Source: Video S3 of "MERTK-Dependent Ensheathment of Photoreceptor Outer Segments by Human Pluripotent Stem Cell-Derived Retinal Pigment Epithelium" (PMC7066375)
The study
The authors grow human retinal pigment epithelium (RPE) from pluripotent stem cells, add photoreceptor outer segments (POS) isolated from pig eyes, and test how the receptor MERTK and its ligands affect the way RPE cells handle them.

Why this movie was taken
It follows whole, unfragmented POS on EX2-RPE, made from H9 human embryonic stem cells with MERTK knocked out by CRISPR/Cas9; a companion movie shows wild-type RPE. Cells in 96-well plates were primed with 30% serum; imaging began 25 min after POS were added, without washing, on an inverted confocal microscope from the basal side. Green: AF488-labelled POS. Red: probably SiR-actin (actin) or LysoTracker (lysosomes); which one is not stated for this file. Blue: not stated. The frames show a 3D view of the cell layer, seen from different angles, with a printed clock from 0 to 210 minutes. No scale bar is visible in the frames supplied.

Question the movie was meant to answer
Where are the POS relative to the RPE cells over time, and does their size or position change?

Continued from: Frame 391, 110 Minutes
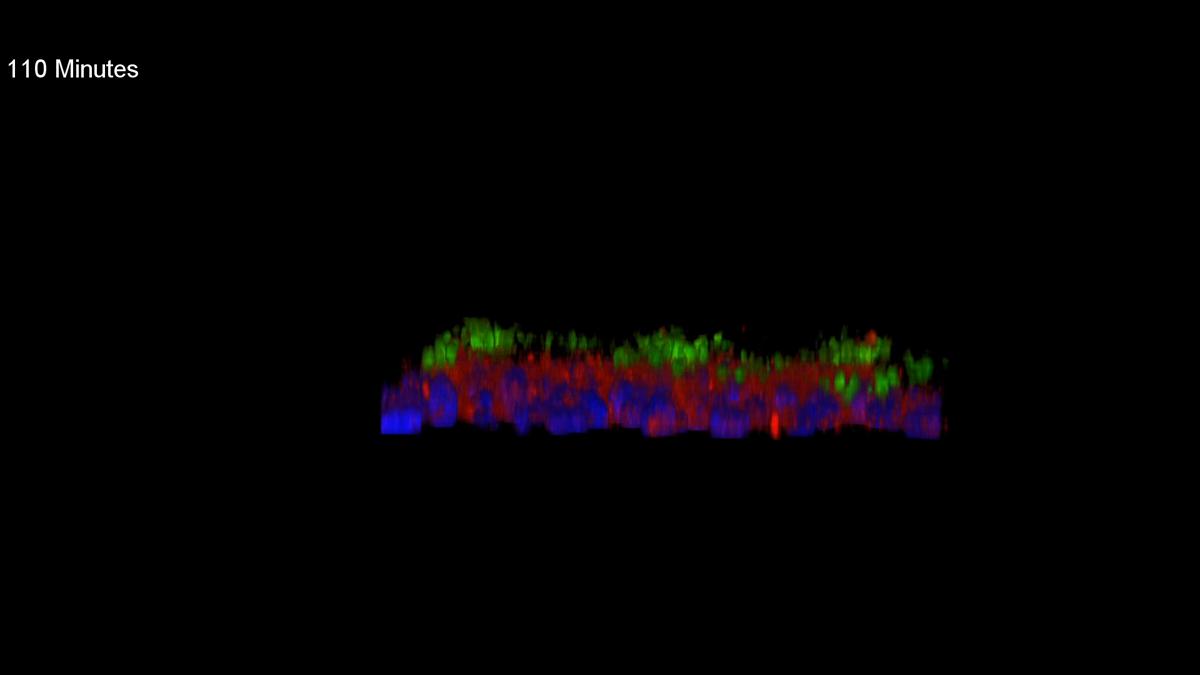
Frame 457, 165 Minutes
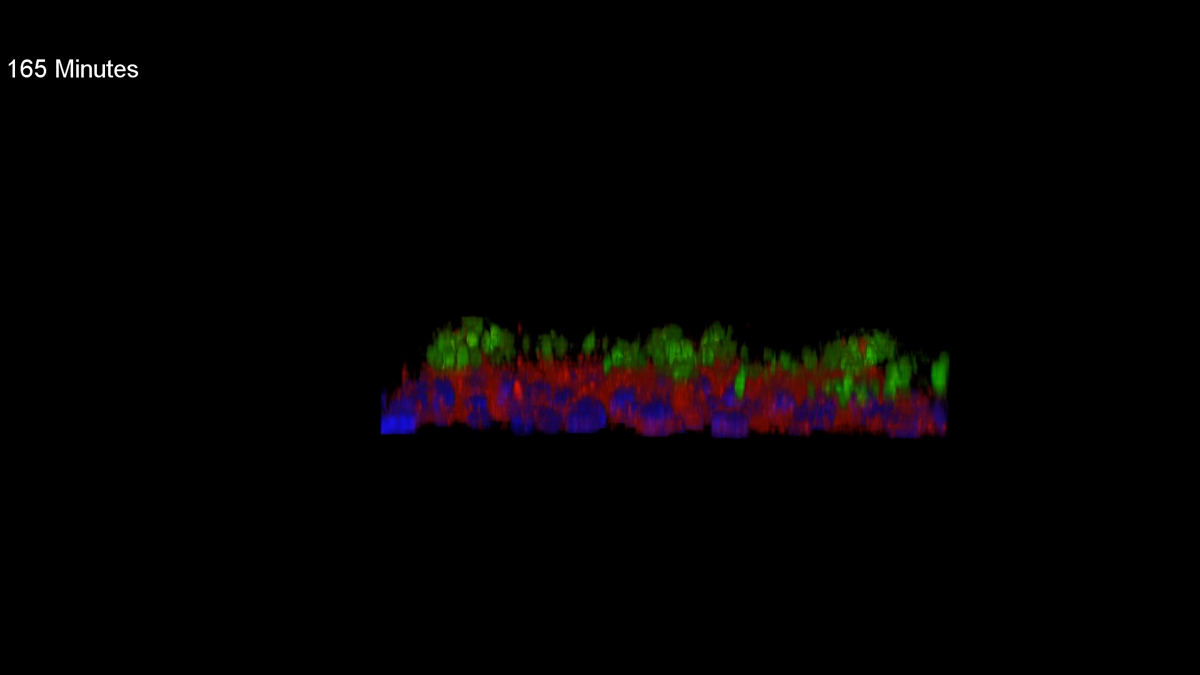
The MERTK-deficient RPE keeps its POS load on the apical side, and the low-lying POS behave like surface cargo at the near edge rather than phagosomes. The group below the lateral clump dips at about 125 minutes and is about twice as large by 155 to 165, as the near-edge band in the tilted view fills in the same way and almost piece for piece. It does not sink toward the basal side. New POS landing and rearranging on the near edge explain this better than inward transport.

One tall POS beside the central clump becomes distinct below the apical LysoTracker edge by about 120 minutes and stays at that depth through 165. It matches a single bright POS above a near-edge nucleus in the tilted view, away from the central gap. It therefore probably rests on the near edge as well; its tall shape is probably axial blur.

POS also fill in between the central and lateral clumps and build up at the lateral end, so binding continues. The LysoTracker-positive spot high in the lateral clump persists with it, favouring attached material over cargo processed inside a cell.

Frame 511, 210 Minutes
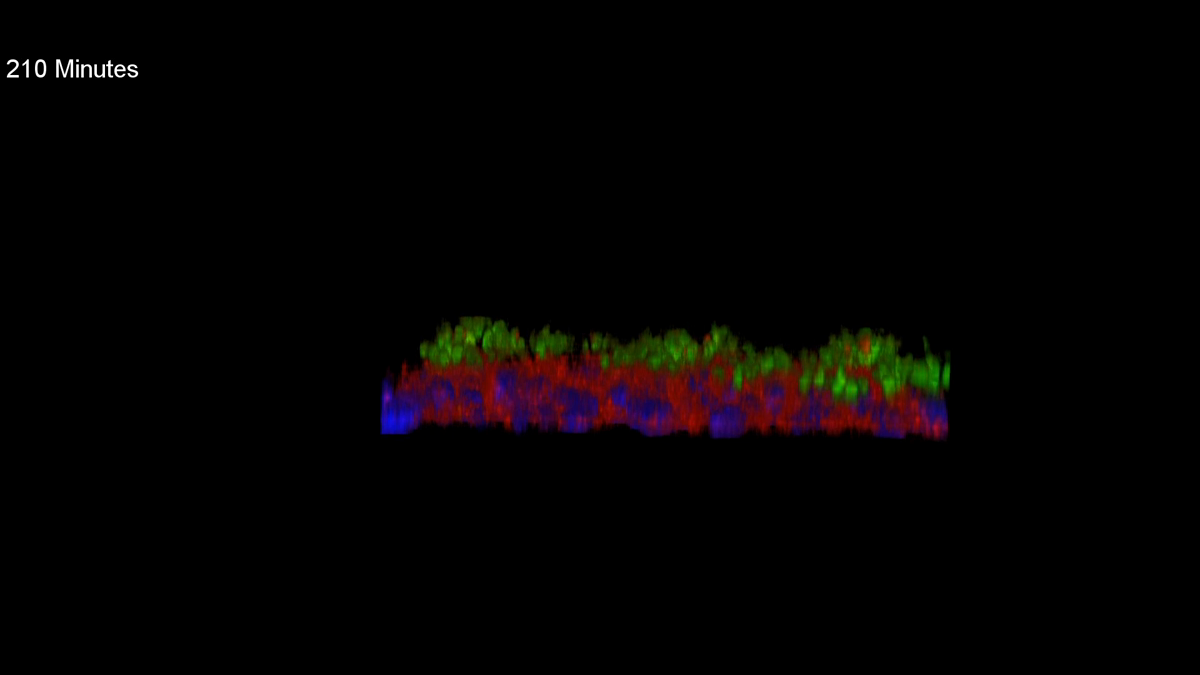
The MERTK-deficient RPE ends the side-on sequence at 210 minutes with its POS still on the apical side, joined into a more continuous layer. POS at the lateral end merge with the lateral clump, and the dip beside the central clump partly fills, while the mound at the opposite end holds its place and height. Rounded pieces remain distinct with no consistent shrinkage, fitting tethering and POS-to-POS adhesion without much engulfment or digestion.

The group below the lateral clump grows a little from 165 minutes and remains as a row of large pieces at 210. The same row runs along the near edge in the tilted view, with matching pieces, and lies at about the height where the near-corner cells end. The LysoTracker-positive band between this row and the clump above is therefore probably cells farther back, seen over the near edge, not cytoplasm covering engulfed POS. The row does not sink; limited MERTK-independent uptake stays possible but unproven.

The single POS beside the central clump, also at the near edge, ends slightly shallower, the opposite of inward transport.

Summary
RPE normally clears shed POS in steps: αvβ5 integrin tethers them, ligand-bound MERTK triggers actin-driven engulfment, and lysosomes digest them. MerTK-deficient rat RPE binds POS but forms no phagocytic cups beneath them, even with Protein S (PMC8394172). The on-screen label supports this being the MERTK-knockout line, so tethering should continue while engulfment stalls.

At clock 0, 25 minutes after feeding, a few POS already sit mostly on the apical surface. The central clump grows to about a dozen pieces by 20 minutes and reaches nearly its full extent by about 75 to 90. Later gains occur mainly at smaller sites: a near-edge group appears at the lateral corner by about 80 minutes and becomes a dense band by 190. From the side, scattered pieces become an almost continuous apical layer by 55 minutes, which is more joined up at 210. Visible POS area rises about sixfold, partly by unmasking, though POS standing clear of the cells increase as well. Main clumps hold their places over nearby nuclei. Continued settling, MERTK-independent tethers and POS-to-POS adhesion probably explain this. LysoTracker fades, becomes patchy and partly recovers; the wild-type companion shows a similar fade and rise, so this does not report MERTK loss. It never gathers around the clumps.

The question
Most POS remain on or above the apical edge throughout, best shown side-on at 0, 55, 110 and 210 minutes. Their main change is accumulation: clumps enlarge and join, while established clumps stay in place, as the tilted views at 130 and 210 minutes show. Piece size shows no consistent fall, and no group moves steadily toward the basal side. The groups that look low from the side match POS at the sheet's near edge in place, timing and shape, so they are probably surface POS in front of the layer, not uptake. Small, faint POS among the cells leave limited uptake unresolved, because no marker outlines the apical membrane.

The companion movies give the contrast. In wild-type RPE with LysoTracker, POS become smaller and more numerous, and the share of POS area carrying strong LysoTracker signal rises from about 4% at clock 0 to about 40 to 50% by 75 to 175 minutes. Here, after an early mixed signal fades, it stays near 2 to 6%. Apical movies with labelled actin likewise show wild-type POS broken into pieces while POS on the knockout stay intact. This supports MERTK being needed for fragmentation and delivery to acidic compartments, although only single fields are shown and display settings may differ.

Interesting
1. POS build up at fixed sites while neighbouring cells stay nearly bare. Some cells may carry more integrin or bridging ligand, or early POS may seed later adhesion. The pattern is clear; the cause is uncertain. Map β5 integrin and MFG-E8 before feeding, then add two POS batches with different labels and block integrin.

2. A dim, nucleus-wide mass stands above lateral cells from 10 to 20 minutes and gives way to separate pieces by 25 to 30. A loose aggregate dispersing, or drifting off as others land, seems likelier than RPE-driven fragmentation; moderate confidence. Image faster, and follow labelled POS settling on glass without cells.

3. A LysoTracker-positive spot persists high in the lateral clump at 110 and 210 minutes, and almost all POS carry mixed signal at clock 0, even those free of the cells. Stuck dye, debris or a raised cell process seems likelier than a phagolysosome, with low to moderate confidence. Image labelled POS without cells, neutralize lysosomes with bafilomycin, and stain for LAMP1.

